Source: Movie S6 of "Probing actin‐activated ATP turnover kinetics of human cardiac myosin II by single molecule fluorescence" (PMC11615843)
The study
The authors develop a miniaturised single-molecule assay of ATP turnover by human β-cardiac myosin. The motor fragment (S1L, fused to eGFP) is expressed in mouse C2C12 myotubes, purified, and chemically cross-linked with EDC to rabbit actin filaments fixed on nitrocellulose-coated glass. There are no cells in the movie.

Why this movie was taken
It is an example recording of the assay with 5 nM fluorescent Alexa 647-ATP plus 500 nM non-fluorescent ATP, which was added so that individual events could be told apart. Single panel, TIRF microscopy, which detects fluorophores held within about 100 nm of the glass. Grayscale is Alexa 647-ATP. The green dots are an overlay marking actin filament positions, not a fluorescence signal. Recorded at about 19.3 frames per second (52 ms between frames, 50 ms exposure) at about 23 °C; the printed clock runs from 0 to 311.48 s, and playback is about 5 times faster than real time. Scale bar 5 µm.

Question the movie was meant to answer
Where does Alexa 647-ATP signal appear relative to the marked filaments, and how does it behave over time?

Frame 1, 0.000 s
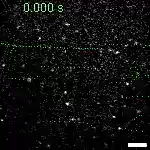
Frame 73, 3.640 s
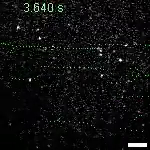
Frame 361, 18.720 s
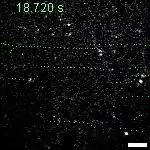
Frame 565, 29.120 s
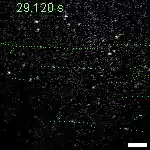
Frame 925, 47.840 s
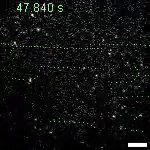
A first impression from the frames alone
The actin-specific excess is strongest among slow events, the reverse of a simple fast activated-turnover signature. In the earlier notes' count, events were about 2.4-fold denser on marked actin, rising to about threefold for events over 1 s. Median dwell was about 2.6 s on actin against 1.0 s off it. Activated turnover should last a fraction of a second, so the visible excess is mostly slower than the reaction the assay is built around. Possible causes are nonspecific ATP binding to heads, cross-linked heads held where actin activates them poorly, a slow state of the isolated cardiac head, or slow release of the Alexa product. Two cautions apply. The movie shows a new image only about every 0.52 s, which hides most fast turnovers. The shifted control lines also carry no overlay dots, and those dots could help the detector or prolong apparent dwells.

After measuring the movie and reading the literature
Slow ATP-binding excess is not confined to actin
Glowing ATP does linger more often on marked actin filaments than beside them, but it lingers in the same pattern on myosin spots away from visible filaments, and the preference for slow events is about what the paper's own mostly fast kinetics give when only every tenth frame is seen.

Each flash is one fluorescent ATP held near the glass. The first reader saw more flashes on marked actin than beside it, most strongly among long ones, and read this as the reverse of fast actin-activated turnover. The direction of the counts is right; the reading is not supported.

The deciding controls (myosin-free actin, actin-free myosin, full-rate S6 data) are not available. Overlay dots could help a detector, so I removed them and gave control lines identical removed dots. Flashes are still 1.5 times denser on marked actin, rising to 2.2 times for three or more images and 3.3 times for ten or more. Of 11 filaments, 8 exceed their neighbourhood for all flashes and 9 for those of two or more images. Both medians are one image, so the reported 2.6 s median is not reproduced.

The "bare" control is not bare. The paper's eGFP image of this field shows unmarked filaments and off-filament myosin spots covering 20-25% of the shifted lines. Against eGFP-negative glass, marked actin is enriched 1.9 times overall and 4.9 times for long flashes; off-filament spots 3.9 and 10 times. The excess has a similar shape in both: 57% and 53% last two or more images, the interval on the difference including zero. The slow excess is therefore not confined to actin.

Nor does it contradict fast turnover. A 145 ms event is usually missed by one 50 ms exposure every 0.52 s; a 3 s event rarely is. The paper's own distribution, 82% fast, planted in this movie, came back as 47/12/16/24% at 1, 2, 3-5 and 6+ images, against 43/16/20/21% measured. S6 alone does not demand the 145 ms phase, since 0.35 and 2 s also fit. Movie S5, without overlay and read at 104 ms, has 68% of its filament excess under 0.42 s, meeting one of the reader's refutation criteria in a different field. Its long share, 0.18, is below the 0.28 of the planted mix.

The paper already plots slow phases on actin, assigns them to nonspecific binding and basal turnover, and says adsorbed S1L also binds Alexa-ATP. Its 2021 predecessor found the intermediate phase with and without actin. What I did not find is a dwell comparison between filament and off-filament myosin in one chamber.

That leaves a modest lead. In S5, off-filament spots have a short share of 0.65 (0.48-0.76). But 12 of 31 spots were silent, six supplied 158 of 220 events, and empty glass also flashes briefly. Hidden actin, dye photophysics and contaminants are not excluded; I give it one chance in five.

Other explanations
These concern the identity of the slow part or a different cause; 1 and 2 are compatible with the best explanation.
1. Nonspecific ATP binding to the head outside the active site (the authors' reading of the ~0.3 /s phase). Fits a similar dwell mix on and off filaments; no blocked-site control here. About 55% for most slow events; untested.
2. Basal turnover by poorly activated or adsorbed heads. Expected dwell is tens of seconds; injected basal events gave 43% at six or more images, measured 21%. Noise fragments long events (60 injected gave 273 runs), so a minority share is possible. About 20%.
3. A slow state special to actin-linked heads, or slow Alexa-ADP release there. Predicts longer dwells on actin than on off-filament S1L. Point estimates lean that way (0.57 vs 0.53; 0.24 vs 0.17) but intervals include zero, so a moderate effect is not excluded. About 8%.
4. Overlay dots cause the excess. They nearly double raw counts, but the excess survives inpainting with matched controls (7) and appears in overlay-free S5 (21, 28). Under 3% as sole cause.
5. Illumination, cleanliness or a few sticky sites. Local controls and removal of the most occupied pixels keep the enrichment, though 2-3 of 11 filaments lack it (7, 19). About 5%.
6. Dye blinking or bleaching shortening events. The paper cites bleaching as low as 0.004 /s (9); not testable here.

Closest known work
PMC11615843 (source, opened): same assay, slow phases on actin plotted; no spatial on/off dwell control found.
PMC7806905, Usaj 2021 (nearest other paper, opened, passages): skeletal HMM, triple-exponential dwells on actin (~3, 0.5-0.6, 0.05-0.08 /s). The unexplained 0.2-0.5 /s phase occurs with and without actin and survives active-site blocking; read as nonspecific binding. A >2 /s phase WITHOUT actin in standard buffer was removed by optimisation and attributed to photophysics and contaminants. What is left as new: only the same-field comparison of filament and off-filament S1L dwell mixes for cross-linked cardiac S1L.
PMC9674027, Pilagov 2022 (opened, passages): fluorescent ATP in myofibrils, three lifetimes; notes the fastest phase is likely dominated by nonspecific immobilisation and corrects amplitudes for event frequency. Different preparation.
PMC12023885 (seen in search only, not read): slow-turnover states of beta-cardiac myosin fragments.

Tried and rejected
Overlay-dot artefact as sole cause: rejected by inpainting with matched dot masks and by overlay-free S5 (21, 28). Images as ten-frame averages: not favoured by within-event variation (18). Fast fraction from S6 alone: abandoned, fast times 0.05-0.2 s indistinguishable (7). One sticky spot dominating S6: enrichment persists after removing the most occupied pixels (19). Registration of eGFP tracing: density at the spots falls from about 1250-1330 to about 240-500 when points are moved 6-9 px (19), so alignment is good to 1-2 px. Positive controls: injected events of known lifetime (20, 37). Limits: S6 decoded every tenth frame and S5 every second; S5 has no cold ATP, so crowding can lengthen filament dwells; injected slow events were split by noise and merged with existing runs (net short fraction below zero, 37), so absolute rates were not fitted; the two bootstraps resample image tiles within one field each.

